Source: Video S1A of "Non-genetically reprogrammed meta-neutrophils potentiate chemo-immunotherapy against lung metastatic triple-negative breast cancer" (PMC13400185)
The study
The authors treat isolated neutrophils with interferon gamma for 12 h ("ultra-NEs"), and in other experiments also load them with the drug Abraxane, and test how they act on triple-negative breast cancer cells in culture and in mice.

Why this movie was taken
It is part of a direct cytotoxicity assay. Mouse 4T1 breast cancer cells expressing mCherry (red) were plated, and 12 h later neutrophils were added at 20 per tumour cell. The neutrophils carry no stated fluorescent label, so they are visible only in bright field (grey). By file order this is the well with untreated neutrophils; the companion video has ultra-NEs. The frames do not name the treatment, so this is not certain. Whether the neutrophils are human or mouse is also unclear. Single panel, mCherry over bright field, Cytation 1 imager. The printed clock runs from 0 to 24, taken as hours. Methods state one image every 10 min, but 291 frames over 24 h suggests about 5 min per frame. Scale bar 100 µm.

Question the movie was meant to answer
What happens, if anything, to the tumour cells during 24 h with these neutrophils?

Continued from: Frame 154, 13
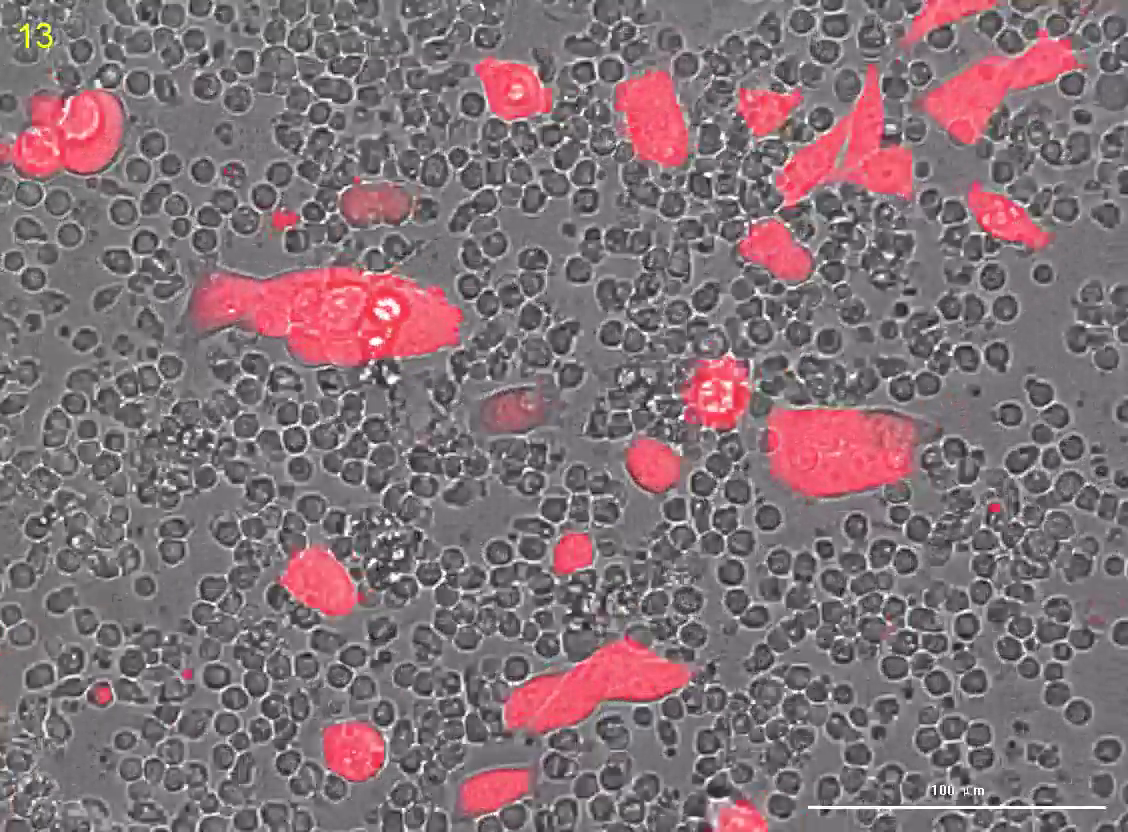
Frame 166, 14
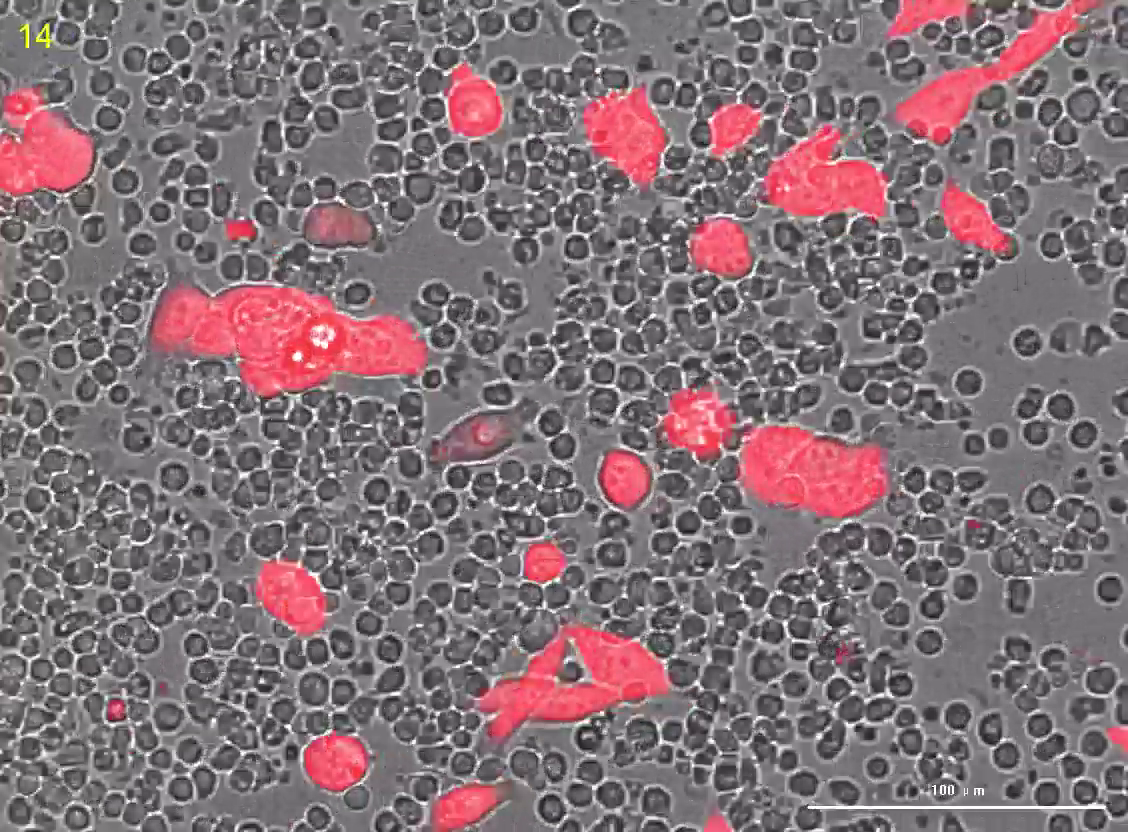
The neutrophils are now mostly round and spread between the tumour cells, which keep remodelling; none clearly lyses. Densely packed neutrophil patches remain where swarms stood, and a continuing focus change hides the bright glints of piled cells, so the swarms' complete dissolution is less certain than it looks. The broad sheet's dim far end refills with mCherry early in the interval, so that dimming was reversible thinning or retraction, not lasting damage. The knobbly round cell touches the sheet again and is still against its edge at clock 14. Its rim stays bumpy for the whole hour, which suggests sustained blebbing or failed re-spreading, but its retained mCherry still argues against lysis.

The dim body below the large mass stretches into a pointed spindle. Active reshaping favours a living weak expresser over a leaky corpse. The one above the mass, which earlier split and rejoined, stays oblong and intact.

Adhesion is changing both ways. In the upper-right cluster, the triangular cell lengthens, and then the group draws together, while the overlapping pair near the bottom pulls apart around a small gap. Beneath the upper-right cluster, the two shed bodies, pressed together, now form one rounded cell.

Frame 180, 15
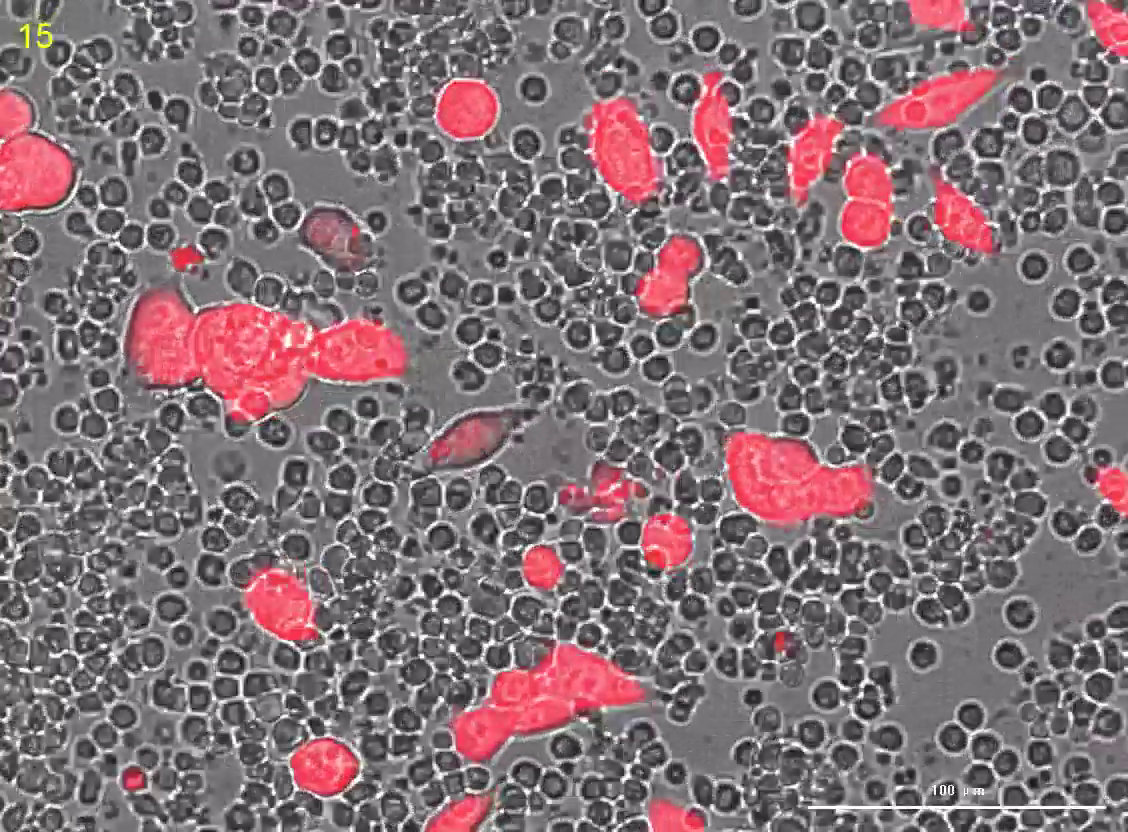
Several tumour cells now round up or divide, and none clearly dies. The smooth cell beside the knobbly one becomes a ball about 17 µm across, then within about five minutes pinches into two lobes, each about 13 µm, close to an equal halving of its volume. This is best read as cytokinesis. In the next five minutes the lobes stretch into a long, thin, dim strand that is ragged by clock 15. Thin, spreading daughters would look dim, though tearing between them is possible; no dense swarm coats them. The knobbly cell alongside becomes smoother.

In the upper-right cluster, one lobe rounds up for about 40 minutes and then cleaves into a tight, equal pair within five minutes, another probable division, while a spindle cell separates. The cell beneath the cluster elongates and pinches into a dumbbell. It formed from two bodies that had pressed together, so they may be parting again rather than dividing. The isolated cell to its upper left rounds into a smooth ball, perhaps entering mitosis.

So many rounding cells close together suggest that the tumour cells still cycle after 15 hours among neutrophils. The blunt dim body becomes pointed for a time, suggesting that it too is alive.

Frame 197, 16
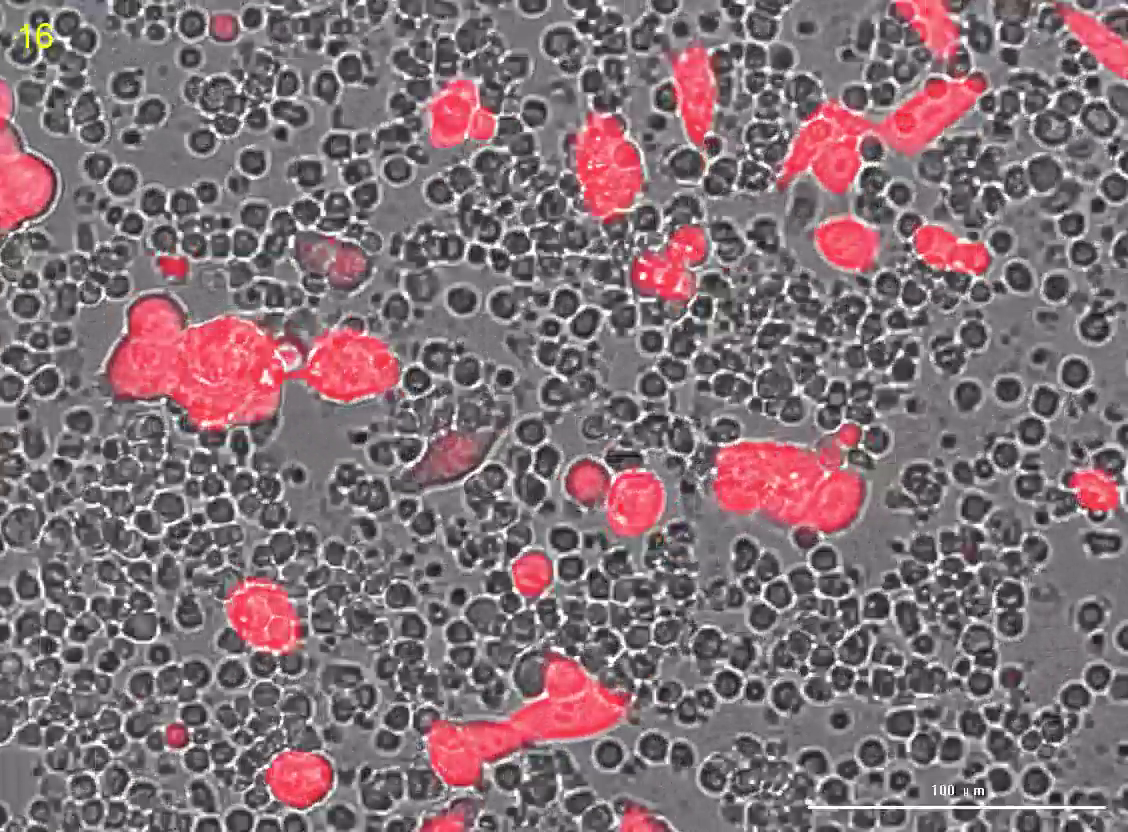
The tumour cells carry several divisions forward, but their daughters often stay round instead of spreading. The thin, ragged strand pulls back within about 15 minutes and resolves into two smooth, mCherry-filled bodies, each 12-13 µm across and joined by a fine bridge that lasts to clock 16. This confirms a division without rupture and suggests that final abscission is slow.

In the upper-right cluster, the tight round pair flattens into two abutting cells, and by the end one stands apart, so these daughters do regain grip. A neighbouring spindle cell rounds up for roughly 25 minutes, then becomes two-lobed, probably through cytokinesis.

The dumbbell beneath has not separated or re-spread; its lobes change number and turn knobbly, which favours blebbing or loosely joined bodies over a clean division. The isolated ball to its upper left breaks into several lobes within about ten minutes, then partly compacts, keeping its mCherry. After an hour of smooth rounding, a disordered division is as likely as blebbing.

The large mass stays bright as its right-hand cell narrows to a thin tether, parts briefly and touches again. The neutrophils remain mostly round and scattered, with no dense coat on the dividing cells.

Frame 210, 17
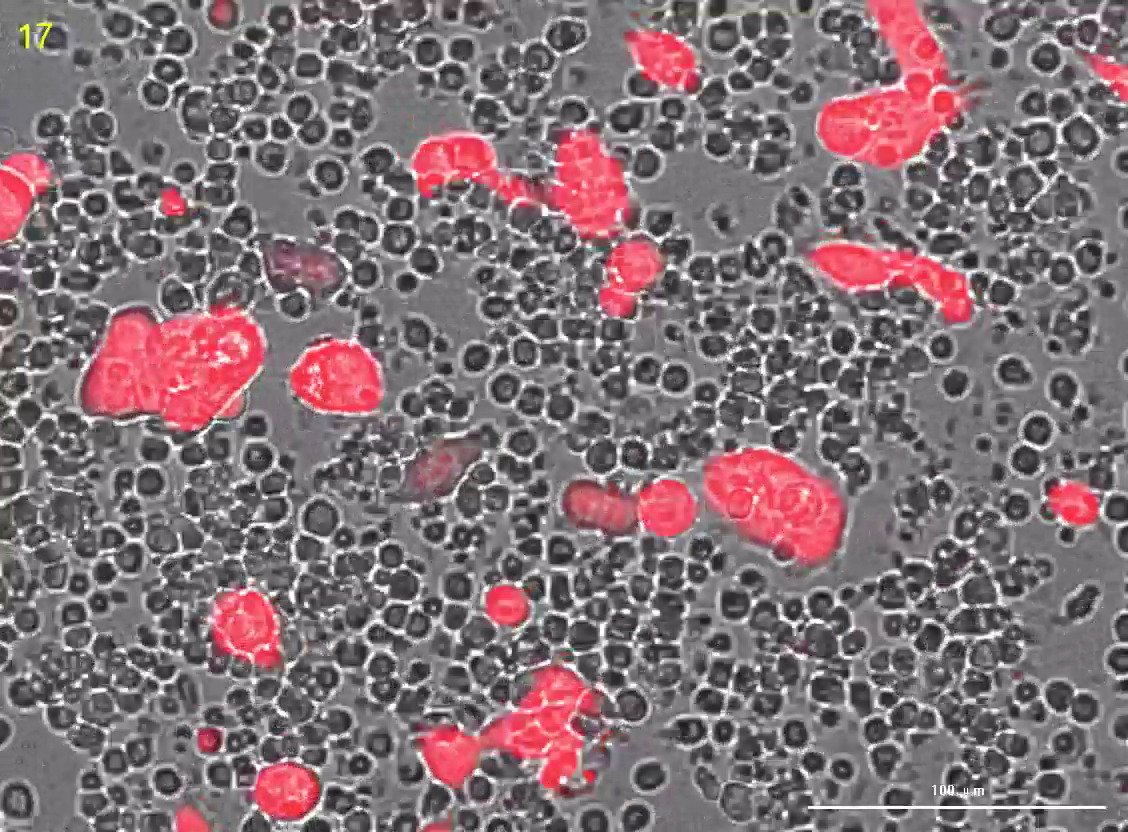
The tumour cells are trading partners by pulling some contacts apart and building others, while one goes through a disordered-looking division. The large mass's thin tether gives way, and both sides stay smooth and mCherry-filled, which suggests that the membrane sealed after contraction. The two-lobed cell to the right, which recently cleaved, stretches into a strand and joins the spread cell beside it. The upper-right cluster draws into a compact body, and the broad sheet takes in its small side lobe. At the very end, the isolated lobed cell sends a strand to the large oval cell on its right.

The two bodies still joined by a fine bridge draw together into one elongated body. Cytokinesis may be regressing; in other dividing cells, daughters that fail to sever the bridge can fuse into one binucleate cell (PMC4891019).

In the bottom pair, the right-hand cell rounds up for roughly 25 minutes, then within ten minutes splits into lobes and looks ragged, with small mCherry-positive pieces at its edge and neutrophils against it. Abnormal or blebbing cytokinesis fits this sequence best; fragmentation remains possible.

The dumbbell beneath the cluster touches the oval cell and leaves it, switching between two and three round lobes without losing mCherry. The neutrophils stay mostly round, without a dense new swarm.

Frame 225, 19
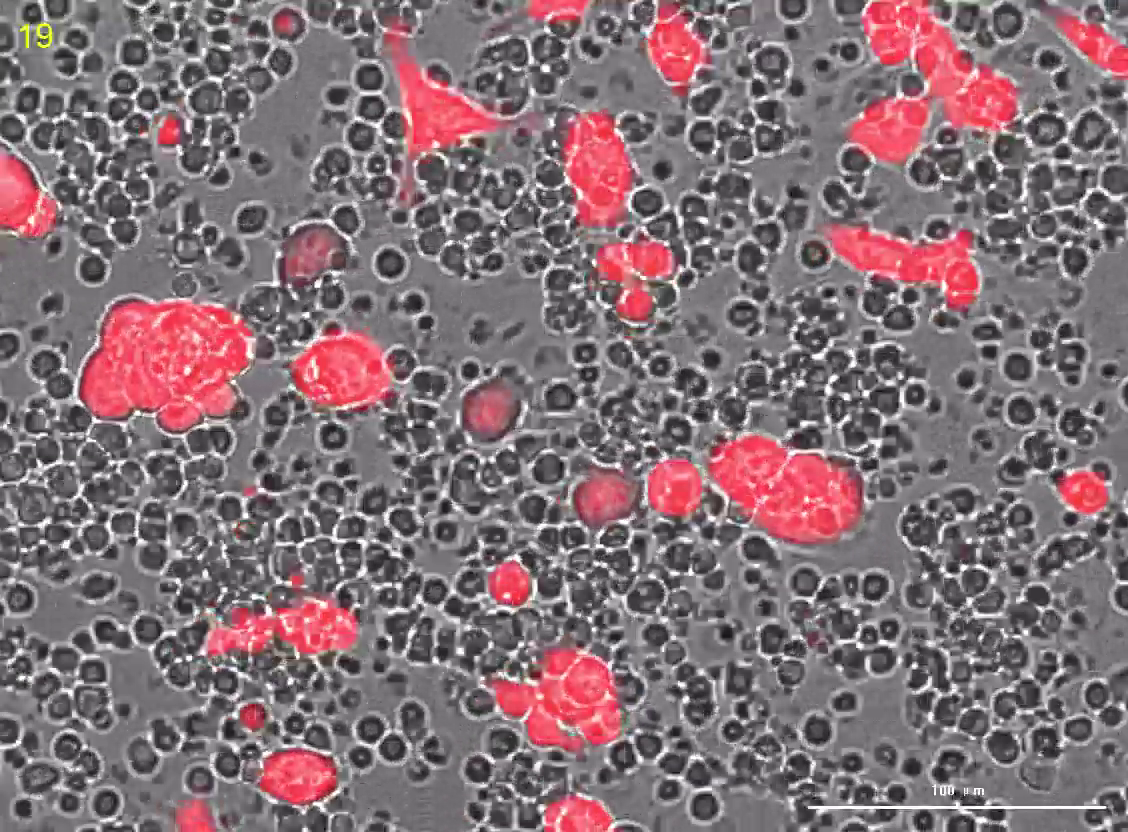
The tumour cells still switch between rounding and spreading, which takes working adhesion and cytoskeleton, and injury remains local. In the pair at upper centre, the connecting strand parts early. The left cell draws into a bumpy ball, rounds up, then at the very end spreads into a large triangle with long processes, so its rounding was not death. The upper-right cluster loosens as a cell separates from it.

In the bottom pair, the ragged cell resolves into smooth, rounded lobes, then draws its partner into a compact cluster with mCherry retained. This fits daughters that divided but did not re-spread, better than fragmentation. The body formed from the two bridged daughters also rounds into a single ball, as a binucleate cell would.

The new injury candidate is at lower left: a compact cell among crowded neutrophils stretches into a ragged strand, with small mCherry-positive pieces nearby. Neutrophil damage, traction or cover could each explain this, and so could an uneven division.

The dim spindle cell rounds up quickly and stays round, from detachment or stress, or less likely prolonged mitosis; retained mCherry argues against gross leakage. The large mass grows lobes, probably blebs or rounding cells.

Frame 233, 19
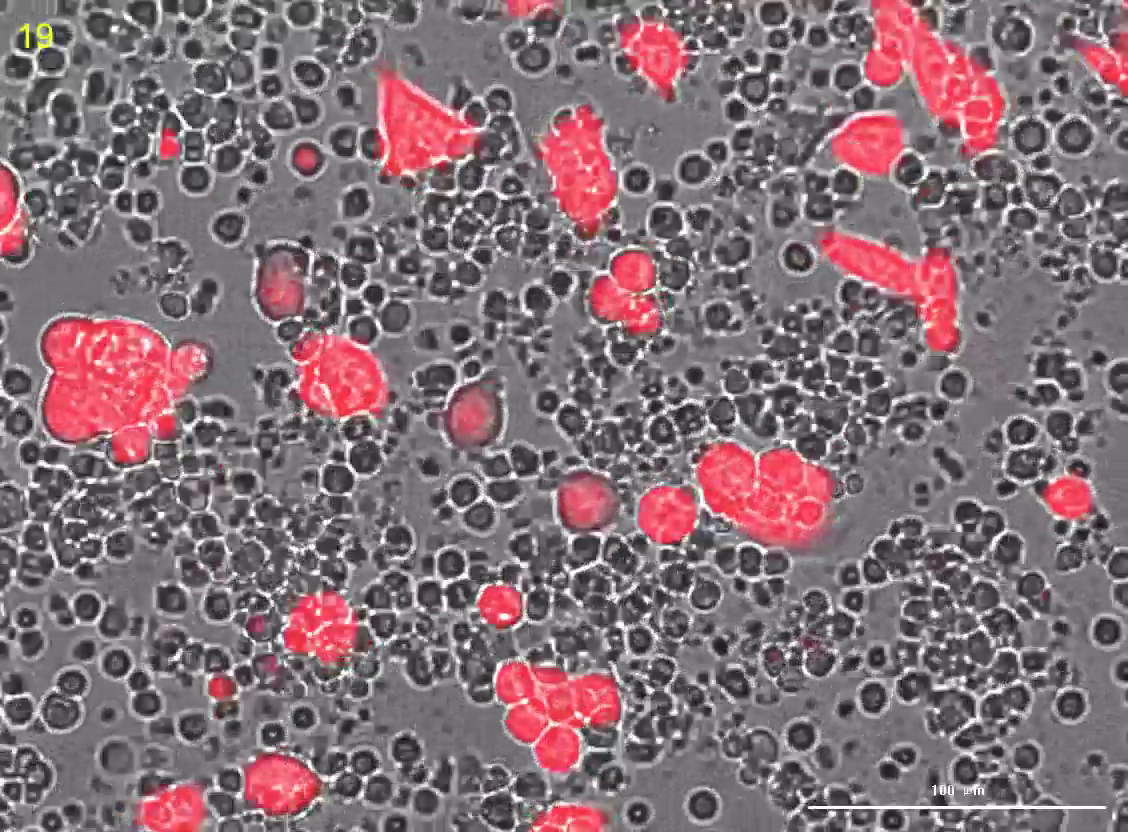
The tumour cell at lower left now gives the strongest sign of local lysis, though only part of it is lost. Its ragged strand thins to a thread and parts. The smaller piece separates as a string of bright lobes, then within about five minutes collapses to faint mCherry-positive patches. Such a sudden loss suggests membrane rupture, and it has not refilled so far; neutrophil uptake or concealment is still possible. The larger piece rounds into a bumpy, mCherry-filled ball among crowded neutrophils. Their contact could have caused the break, but traction or prior damage would look similar.

Elsewhere, the tumour cells round up or bleb without clear leakage. The large mass pushes out knobs, one on a narrow neck, the bottom cluster resolves into smooth round lobes, and the central-right mass also becomes lobed. Weakened adhesion with strong cortical contraction probably underlies this. The newly spread triangular cell draws in its long processes yet stays flat, so rounding is not universal.

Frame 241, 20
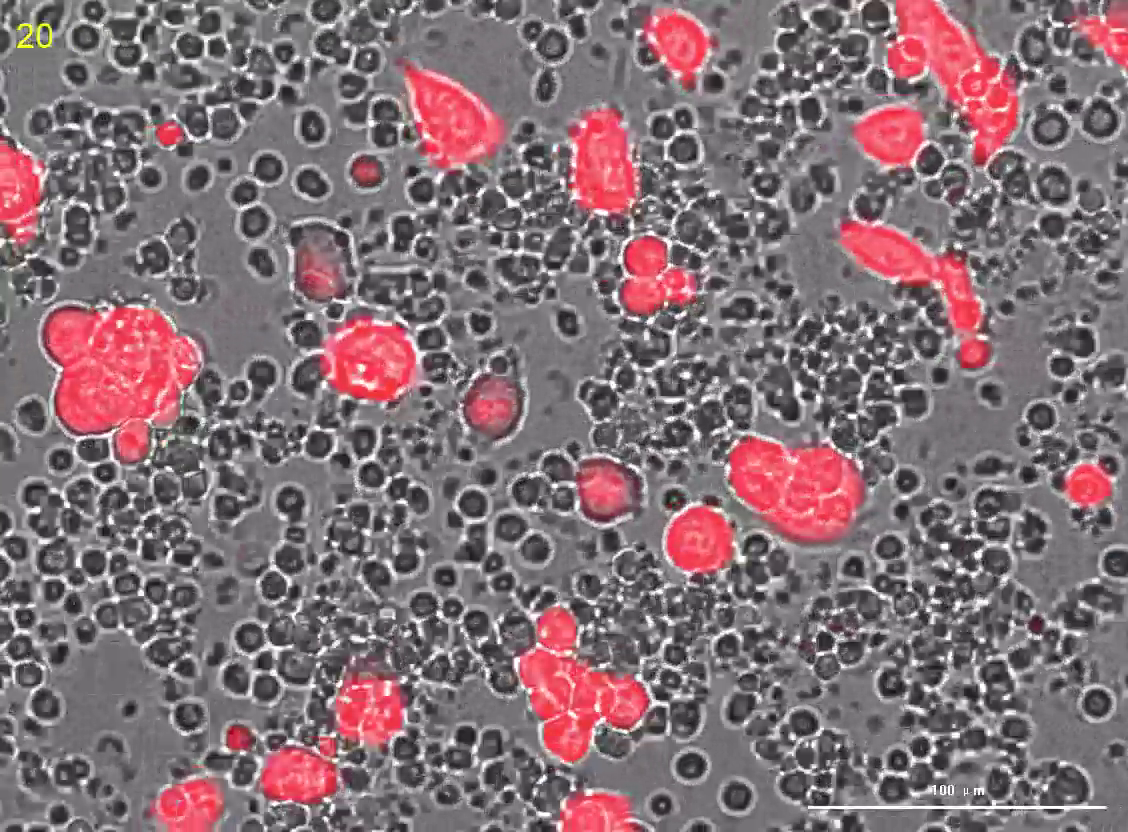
The lower-left tumour cell outlasts its partial loss: its bumpy ball is still mCherry-filled at clock 20. The collapsed patches beside it fade without refilling, which strengthens local lysis, though neutrophil uptake or dispersal could also remove them. The ball and a small mCherry-positive fragment shift together toward the neighbouring oval cell, which barely moves. Their grip on the plate is therefore probably weak, with neutrophil pushing or fluid flow carrying them.

Elsewhere, the tumour cells keep contracting, but some rejoin. The small round cell docks onto the bottom cluster, the central-right mass becomes smoother, and the large mass draws in its necked knob, so that knob was probably a reversible bleb. The lower cell of the right-hand spindle pair instead narrows and beads off its tip. The triangular cell pulls in processes to become a teardrop, still spread.

Most neutrophils stay round, but a packed patch to the right of the bottom cluster now consists of small, granular bodies rather than whole cells. Some neutrophils are therefore probably fragmenting or dying here, with no tumour cell dying beside them. Contact still does not predict tumour-cell loss.

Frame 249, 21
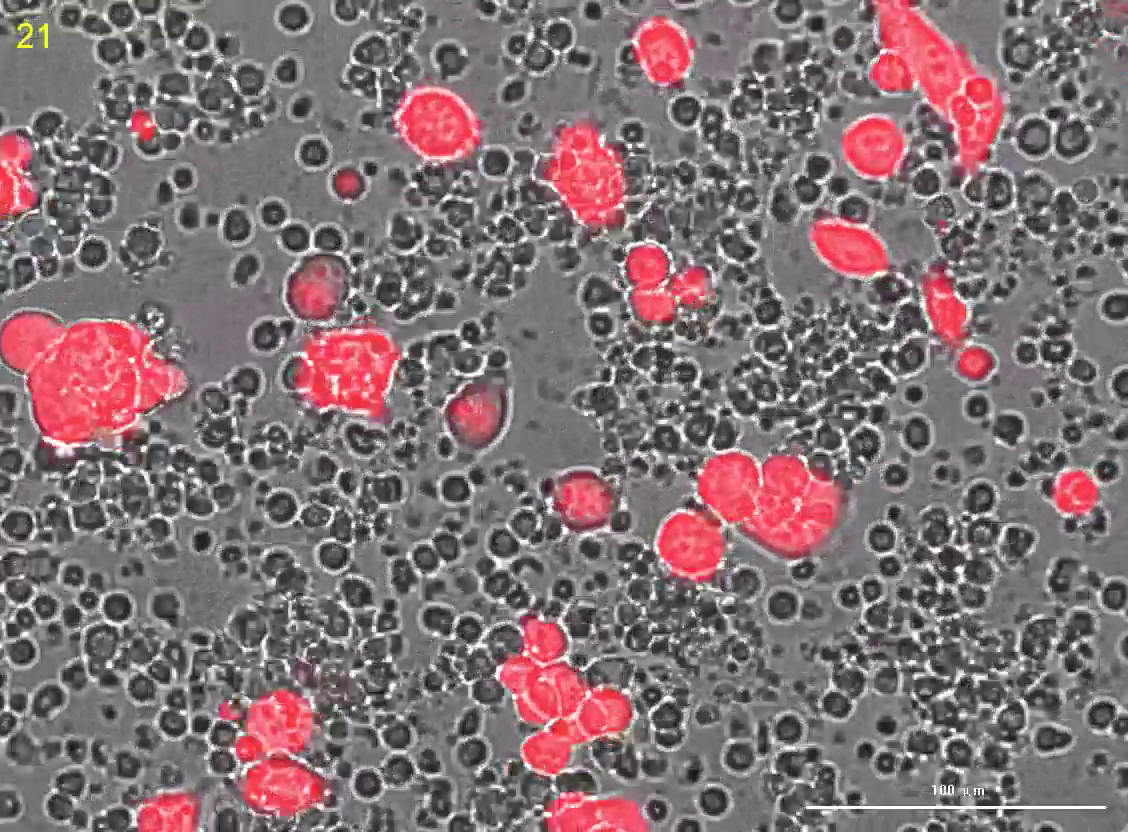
The tumour cells keep giving up contacts and spread shape, but most of them do so without losing mCherry. In the right-hand spindle pair, the upper cell holds its link to its beaded partner for about half an hour, then within roughly five minutes lets go and recoils into a short oval. This speed suggests release of stored cortical tension. Both sides stay bright, so their membranes probably sealed.

The teardrop cell broadens briefly, then rounds to an oval. The cell nearest the large mass instead gains angular corners, suggesting renewed adhesion, and the isolated round cell comes to touch the central-right mass.

On the large mass, the lower knob flattens among neutrophils and shrinks to a pale rim, while another lobe swells at the opposite side. Reabsorption fits most simply, but neutrophil cover or a small local rupture is possible. The lower-left ball becomes smoother and draws close to the oval cell, still mCherry-filled, so the partial loss beside it has not become lysis of the ball.

